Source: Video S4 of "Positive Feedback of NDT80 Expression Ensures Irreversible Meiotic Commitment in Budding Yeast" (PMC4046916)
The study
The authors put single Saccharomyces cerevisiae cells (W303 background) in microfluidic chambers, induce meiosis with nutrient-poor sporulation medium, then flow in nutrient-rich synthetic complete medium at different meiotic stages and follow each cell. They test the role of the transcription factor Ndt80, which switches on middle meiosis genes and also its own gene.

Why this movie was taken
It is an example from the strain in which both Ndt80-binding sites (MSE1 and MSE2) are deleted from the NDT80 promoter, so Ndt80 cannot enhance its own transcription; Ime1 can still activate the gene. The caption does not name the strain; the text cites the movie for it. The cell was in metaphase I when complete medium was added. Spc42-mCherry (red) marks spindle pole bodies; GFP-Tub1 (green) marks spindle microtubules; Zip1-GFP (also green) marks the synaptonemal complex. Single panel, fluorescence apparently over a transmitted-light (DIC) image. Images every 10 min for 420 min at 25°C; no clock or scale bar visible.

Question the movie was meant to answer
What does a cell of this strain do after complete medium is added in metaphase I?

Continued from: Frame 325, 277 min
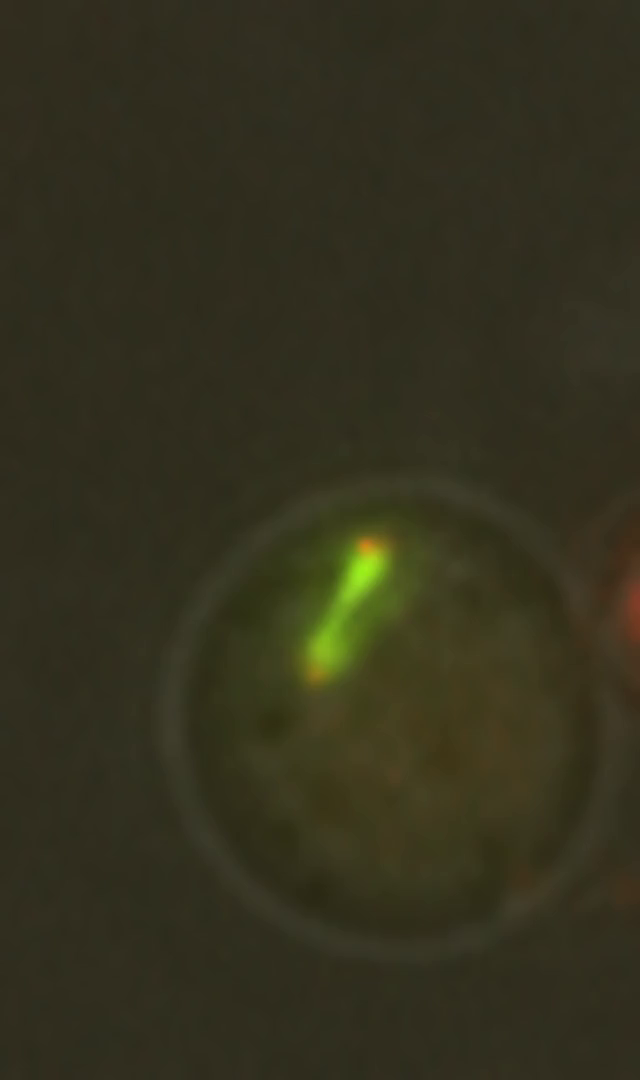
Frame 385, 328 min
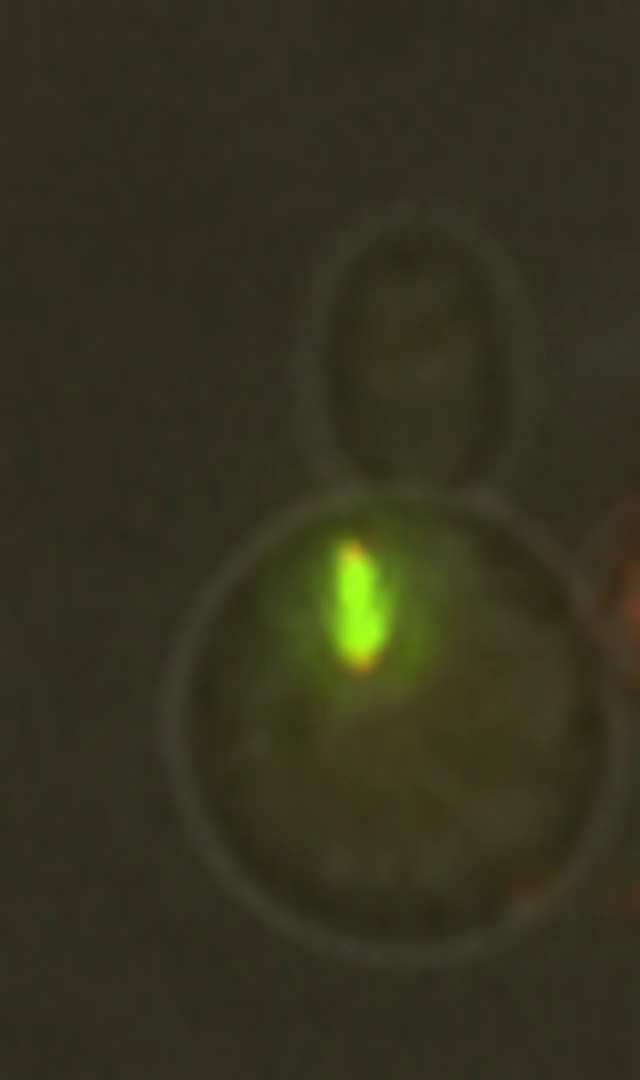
The cell has resumed mitotic growth, budding about five hours after feeding without first completing meiosis I, and its spindle has changed along with it. A faint outgrowth at 294 min becomes an unmistakable bud by 302 min and reaches about 0.6 of the mother's diameter by 328 min. In vegetative cells, G1 cyclin-CDK activates Cdc42, which directs actin and secretion to one cortical site; nutrients have probably restored that pathway here. The bud's elongated form fits strongly tip-directed growth; in another strain, cells fed after entering meiosis form elongated, pseudohyphal-like buds [PMC3369947].

As the bud emerges the spindle shortens: Spc42-mCherry poles about 0.3 of the cell's width apart at 277 min are only about 0.2 apart at 294 min. They stay between 0.2 and a quarter for five views, so tilt alone is unlikely. The thin middle disappears and GFP-Tub1 thickens into a dense rod, with at least 40% more signal by 328 min. A short, thick spindle also accompanies budding in the companion cell that returns to growth from prometaphase I, so this is probably a meiotic spindle being remodelled toward a mitotic one. No view shows it dismantled first, though a brief loss between images cannot be excluded.

Vegetative cells normally build a spindle around or after bud emergence, so this cell has combined a growth programme with a leftover spindle. From 302 min it lies near the neck and roughly along the mother-bud axis, probably oriented by cytoplasmic microtubules. Neither pole has entered the bud, so chromosome segregation is not yet shown.

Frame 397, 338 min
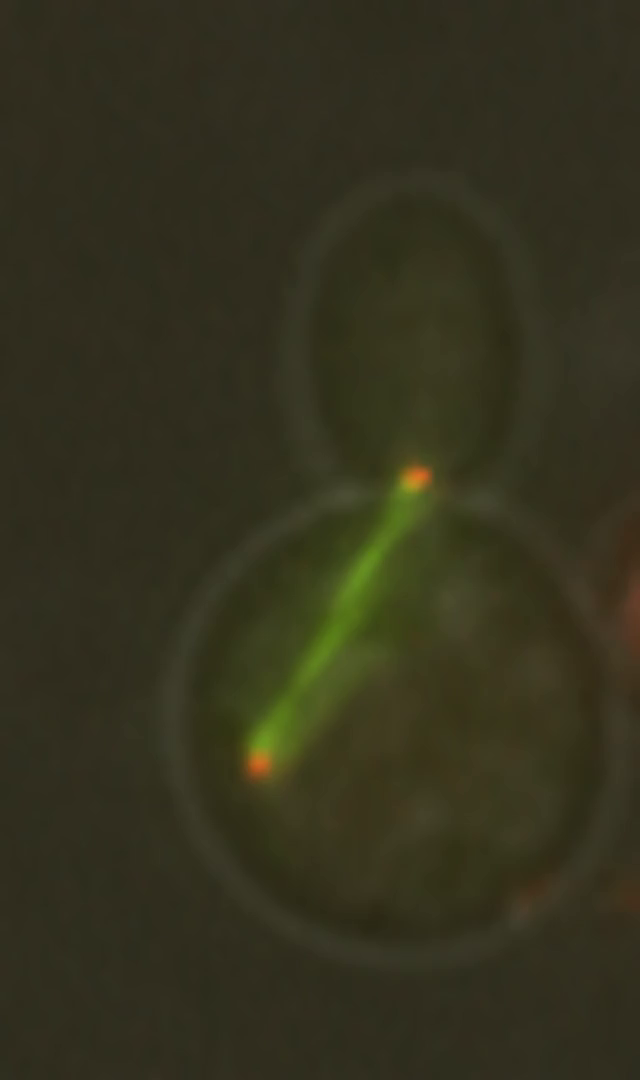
The cell has entered anaphase, sending one spindle pole into the bud neck as in a mitotic division. The Spc42-mCherry poles separate from about a quarter to nearly three-quarters of the mother's width within one 10 min interval, far beyond the earlier fluctuations. The thick GFP-Tub1 rod has become a long, dim bundle, slightly brighter midway. This fits kinetochore microtubules shortening while kinesin-5 slides apart interpolar microtubules that overlap in the middle.

The anaphase-promoting complex has probably activated separase to cleave cohesin, so the long-held spindle was still able to elongate. Resumed growth may have supplied mitotic cyclins and Cdc5 that Ndt80 no longer provided, though this is a guess.

The leading pole sits just inside the neck, probably guided there by cytoplasmic microtubules, while the bud keeps enlarging. Without a chromosome marker, we cannot tell whether homologs or sister chromatids are separating.

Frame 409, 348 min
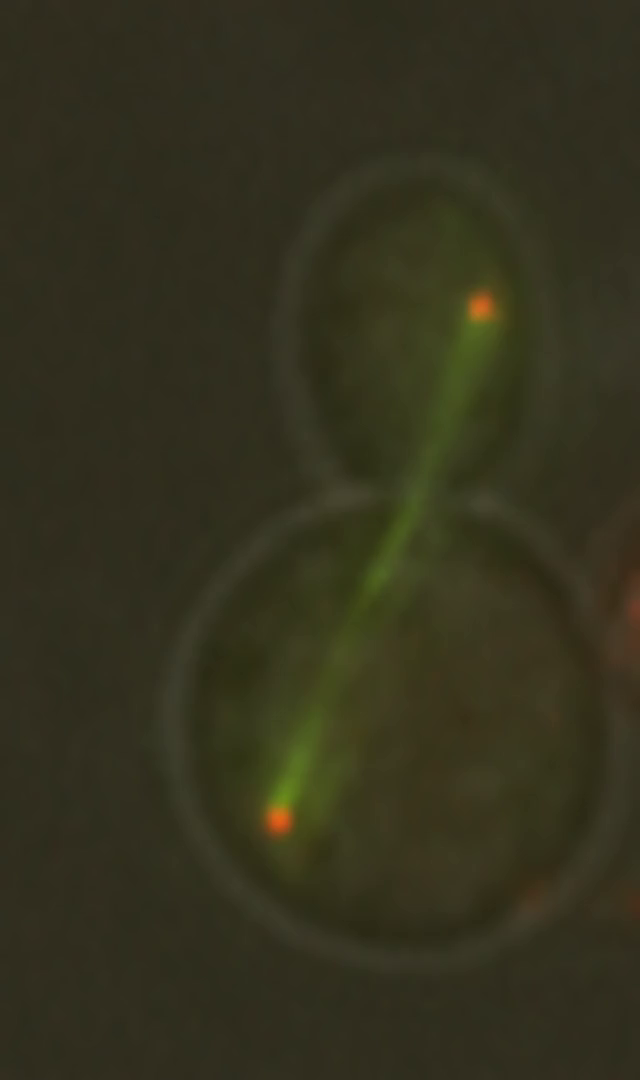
The cell is carrying anaphase through the bud neck, delivering one spindle pole, and probably one chromosome set, into the bud as a mitotic cell would. The Spc42-mCherry poles separate from about three-quarters to one and a quarter times the mother's width, about as fast as in the previous interval. The bud-directed pole moves roughly three times as far as the mother pole, so cytoplasmic microtubules pulling from the bud cortex probably add to the outward push of sliding interpolar microtubules. A faint GFP-Tub1 streak ahead of that pole may be such microtubules.

The spindle is thinner and dimmer, with a slight bright patch at its midpoint, just on the mother side of the neck. This probably marks the remaining interpolar overlap, while the brighter ends are shorter microtubules near each pole.

In vegetative cells, pole entry into the bud helps trigger mitotic exit. Here the spindle is still continuous, so neither exit nor cytokinesis is shown yet.

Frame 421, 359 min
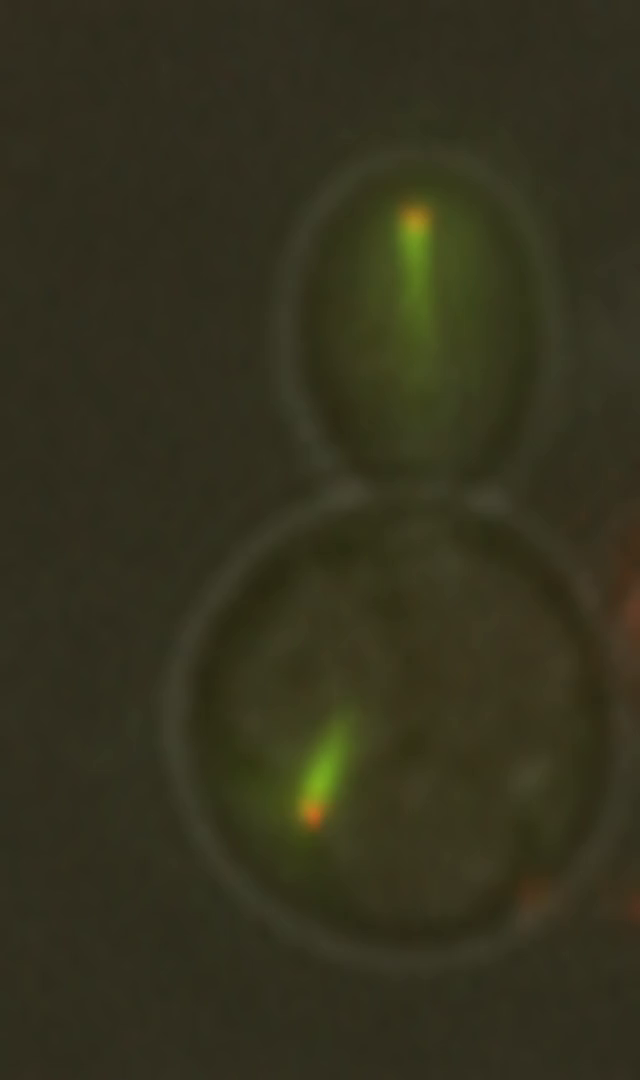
The cell has taken its spindle apart in the middle, leaving one pole in the mother and one in the bud, as a vegetative cell does on leaving mitosis. The continuous GFP-Tub1 bundle through the neck is gone. Each Spc42-mCherry pole now carries its own short, bright bundle pointing back toward the neck.

In vegetative cells, the mitotic exit network releases Cdc14, CDK activity falls, and Aurora B, kinesin-8 and APC/C-Cdh1 help dismantle the overlap, so interpolar microtubules shrink back toward each pole. That probably happened here. The bundles may be half-spindle remnants, or cytoplasmic microtubules regrowing from freed tubulin, which could explain their brightness and the greater haze in the bud.

The poles separate only slightly further, to about 1.3 mother widths, mostly because the bud pole moves nearly to the bud tip, probably pulled by cytoplasmic microtubules. Spindle breakdown supports mitotic exit, but no septum is resolved, so cytokinesis is not yet shown.

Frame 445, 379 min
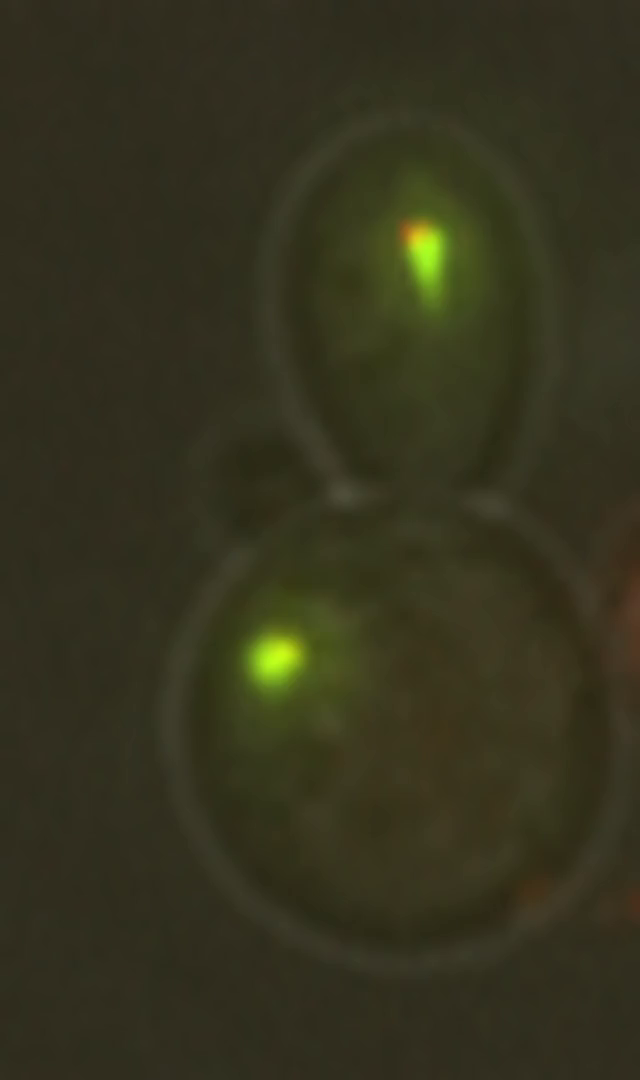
The cell has left mitosis and the mother is probably already starting another cycle, since what looks like a second small bud has appeared beside the first neck by 379 min. Diploid mothers often bud next to the old division site. Rebudding would imply that G1 cyclin-CDK has polarized the cortex again, so the return to growth is more than a single abnormal division. The outgrowth is out of focus, and one view leaves its identity provisional.

The mother's Spc42-mCherry pole moves about a third of a mother width toward this site. At 369 min a faint GFP-Tub1 streak runs along the cortex in that direction, probably cytoplasmic microtubules that pull the nucleus there.

Both GFP-Tub1 bundles shorten, brighten and change direction, and the mother's splays into a fan, which favours regrown cytoplasmic arrays over the half-spindle remnants considered at 359 min. The mother's final compact spot could be an array seen end-on or a new short spindle.

The first bud keeps enlarging as its pole retreats from the tip, fitting release from anaphase pulling. No septum is resolved.

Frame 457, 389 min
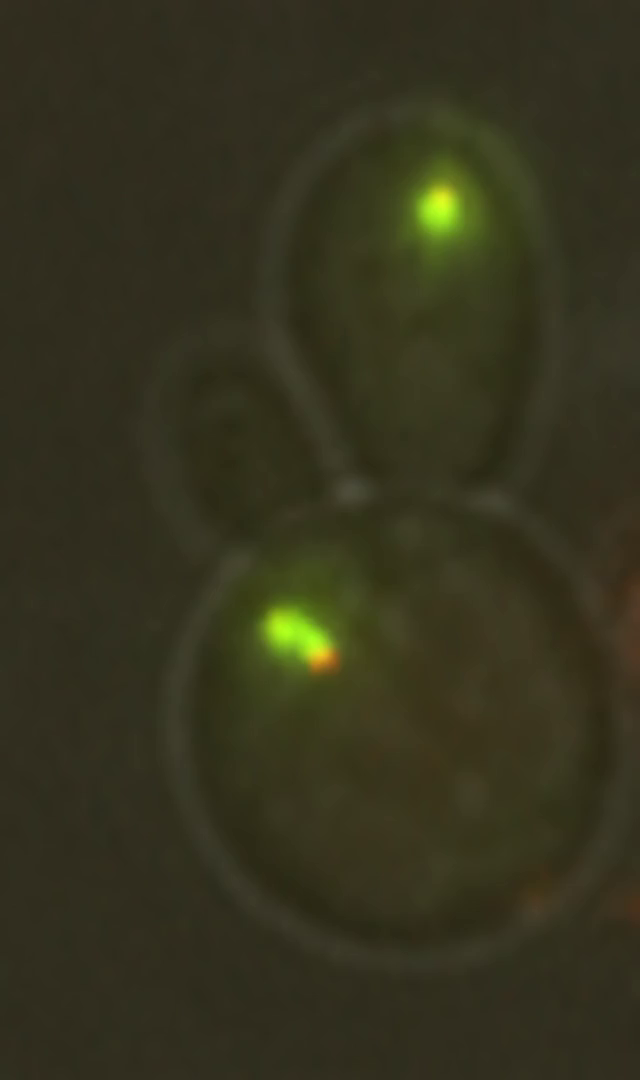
The mother has committed to a second mitotic cycle: the outgrowth beside the first neck roughly doubles in length in 10 min, to nearly half the mother's width, confirming the bud I called provisional at 379 min. The first bud barely enlarges, so secretion has probably been redirected to the new site. The first bud has not rebudded itself, as expected of vegetative daughters, which usually spend longer in G1.

In the mother, GFP-Tub1 now forms a short, two-lobed bar aimed toward the new bud, with Spc42-mCherry clear only at its inner end. This could be a newly assembled spindle whose second pole is masked or dim, or a cytoplasmic array reaching toward the bud; earlier two-lobed rods showed that shape alone cannot prove bipolarity.

The first bud's microtubule bundle becomes a compact spot at its pole, through either shortening or an end-on view. No septum is clearly resolved, so separation of mother and daughter remains unshown.

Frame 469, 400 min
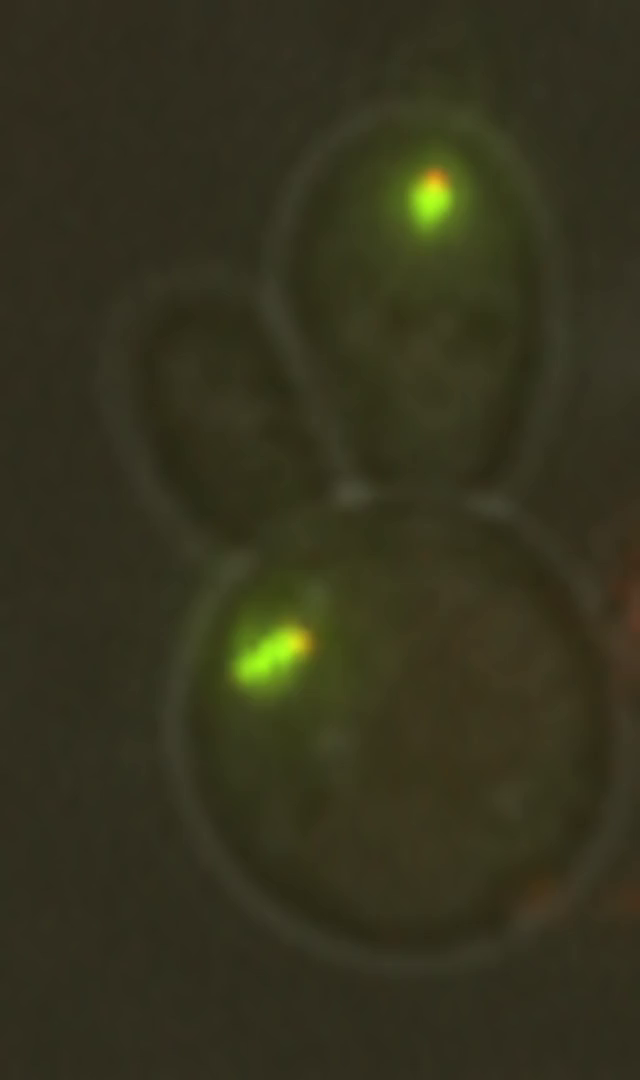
The mother is pressing on with its second mitotic cycle, still channelling growth into the new bud, which lengthens from nearly half to about 0.6 of the mother's width. The first bud scarcely changes and has not budded itself.

The mother's GFP-Tub1 bar is now more likely a short new spindle than a cytoplasmic array. It swings by more than 50 degrees, so it no longer points at the new bud but lies roughly across the mother-bud axis, yet stays compact, straight and slightly two-lobed. Spc42-mCherry is still clear only at one end, now the end nearer the new neck, with at most a faint hint at the other, so bipolarity is unproven. Cytoplasmic microtubules probably turn it, and would still have to align it before anaphase.

In the first bud, Spc42-mCherry now sits on the tip side of a short GFP-Tub1 spot, probably from slight nuclear rotation, with no sign of a second spindle there.

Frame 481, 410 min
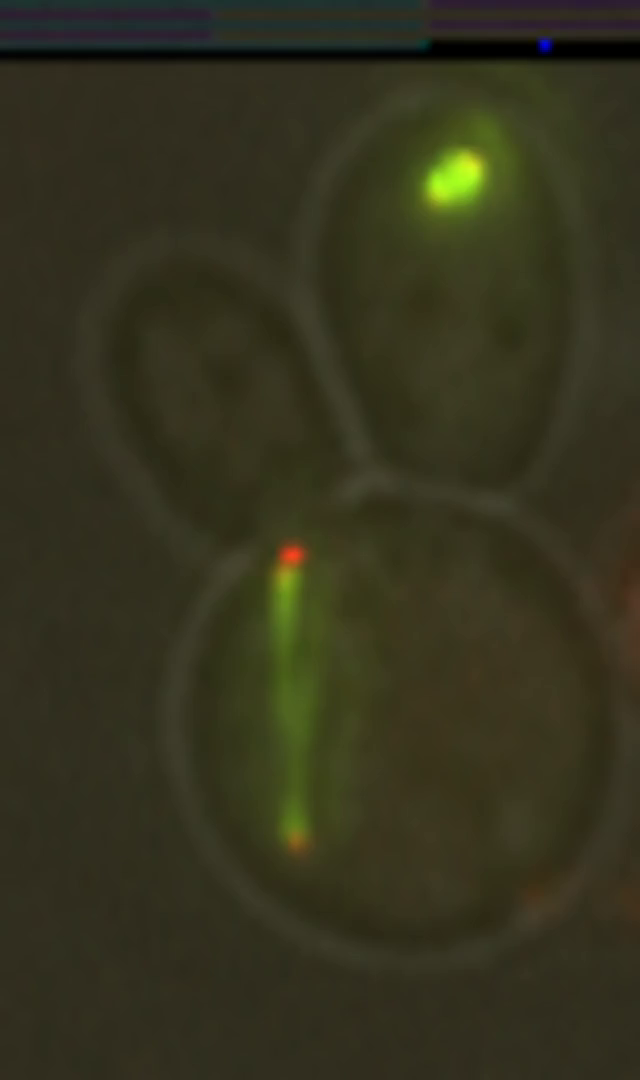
The mother has entered anaphase of its second mitotic cycle, confirming that the bar at 400 min was a bipolar spindle. Spc42-mCherry now marks two poles, and GFP-Tub1 stretches from about a fifth to two-thirds of the mother's width within one 10 min interval. The thin bundle, slightly fuller midway, fits sliding interpolar microtubules after separase has cleaved cohesin.

The spindle has also swung toward the new bud, bringing its leading pole to the neck but not yet clearly inside. That pole is the brighter in Spc42-mCherry; in vegetative cells the older pole usually enters the bud and can carry more mature fluorophore, though focus could also explain this.

The first bud now probably has its own short spindle, with Spc42-mCherry tinting both ends of its GFP-Tub1 bar, which revises my 400 min reading. Faint GFP haze beyond its tip could be an out-of-focus bud. The mother's return to proliferation, at least, now looks sustained.

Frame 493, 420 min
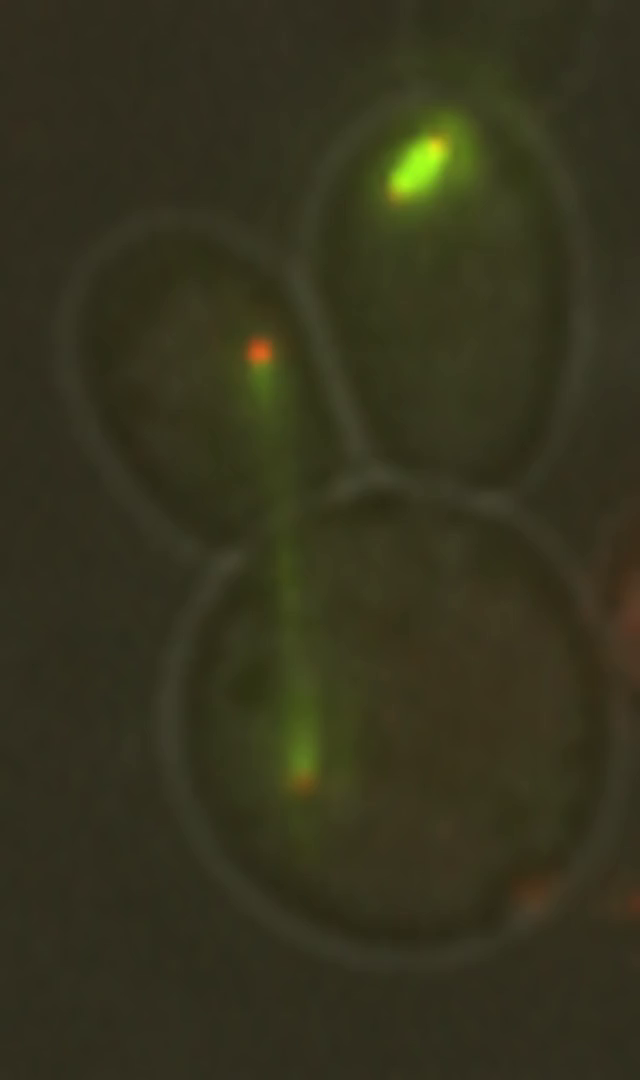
The mother is completing anaphase of its second mitotic cycle, sending one pole, and probably one chromosome set, deep into the second bud. Spc42-mCherry pole separation grows from about two-thirds to nearly one mother width in 10 min. The bud pole advances almost half a mother width while the mother pole also shifts toward the neck. Sliding apart of interpolar microtubules cannot explain that shared shift, so cytoplasmic microtubules probably pull the whole spindle budward. GFP-Tub1 remains continuous through the neck, so mitotic exit is not yet shown.

The first bud now clearly has its own short bipolar spindle, with Spc42-mCherry at both ends. A faint outline and GFP haze beyond its tip are probably its own bud, fitting the distal budding usual in diploid daughters.

Without Ndt80 feedback, this cell stayed in metaphase I for hours, then budded and returned to mitotic cycling instead of visibly finishing meiosis. That supports a need for feedback to sustain commitment, though chromosome content remains unknown.

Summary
In starved yeast, Ime1 starts NDT80 transcription and Ndt80 normally amplifies itself, driving cells through both meiotic divisions. Without this feedback, the cell still had a compact GFP-Tub1 spindle at 0 min, when fed in metaphase I. A dim halo beside it, probably residual Zip1-GFP, faded over the first hour or so. The spindle stayed short for about five hours, tipping, pivoting and bending under the cortex; Spc42-mCherry resolved both poles clearly from 102 min, and their separation fluctuated between about a quarter and 0.4 of the cell's width without anaphase.

A faint outgrowth at 294 min became a clear bud by 302 min. At the same time the spindle shortened to about 0.2 of the cell's width and then thickened, with no disassembly seen. At 338–348 min it elongated through the neck, placing one pole in the bud, and by 359 min it had broken down. The mother rebudded by 379 min, and its new spindle elongated at 410–420 min, sending a pole into the second bud. By 420 min the first bud had its own bipolar spindle. Restored cyclin-CDK activity probably drove these mitotic cycles.

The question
After complete medium is added in metaphase I, this cell leaves meiosis and returns to mitotic growth. The movie answers this clearly for one cell: it stays unbudded with a short spindle to at least 277 min, buds at 294–302 min, divides its spindle across the neck (338–359 min), then starts a second budding cycle (379–420 min). No meiotic division inside the mother and no spores appear. In a companion movie, a cell fed in prometaphase I instead completed both divisions and made spores.

The answer is only partial as to cause. This movie has no matched wild-type cell fed in metaphase I, Ndt80 is not imaged, and one cell gives no frequency. Without a chromosome marker, we cannot tell whether homologs or sisters separated in the first budded division.

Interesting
1. The bud emerged while a bipolar spindle persisted, and the spindle became shorter and denser as it did so. G1-type polarity and M-phase-like CDK activity may have coexisted, although mitotic cyclins normally restrain G1 cyclin expression. The companion cell returning to growth from prometaphase I also budded around an existing spindle. I am confident of the overlap and of the change in spindle shape, not of their cause. Imaging Cln2, Clb and Sic1 reporters would test it.

2. A spindle assembled in meiosis appears to have segregated its poles across a bud neck. It may have pulled homologs apart, giving altered chromosome content or loss of heterozygosity, or kinetochores may first have reattached for sister separation, perhaps while the spindle was remodelled. Pole segregation is certain; chromosome behaviour is unknown. GFP-tagged homologous centromeres, Rec8 imaging and genotyping of the progeny would distinguish these.

3. Anaphase came about five and a half hours after feeding, roughly 45 min after the first hint of a bud. The long wait alone is not proof of a block: the companion cell that finished meiosis, fed earlier in meiosis I, reached anaphase I only at about 270 min. Low Cdc5 or APC/C activity could still have held this spindle until mitotic regulators returned, or a checkpoint could have acted. The timing is clear in this cell, but its cause is speculative. Inducing CDC5, deleting MAD2 and following Pds1 would test these.

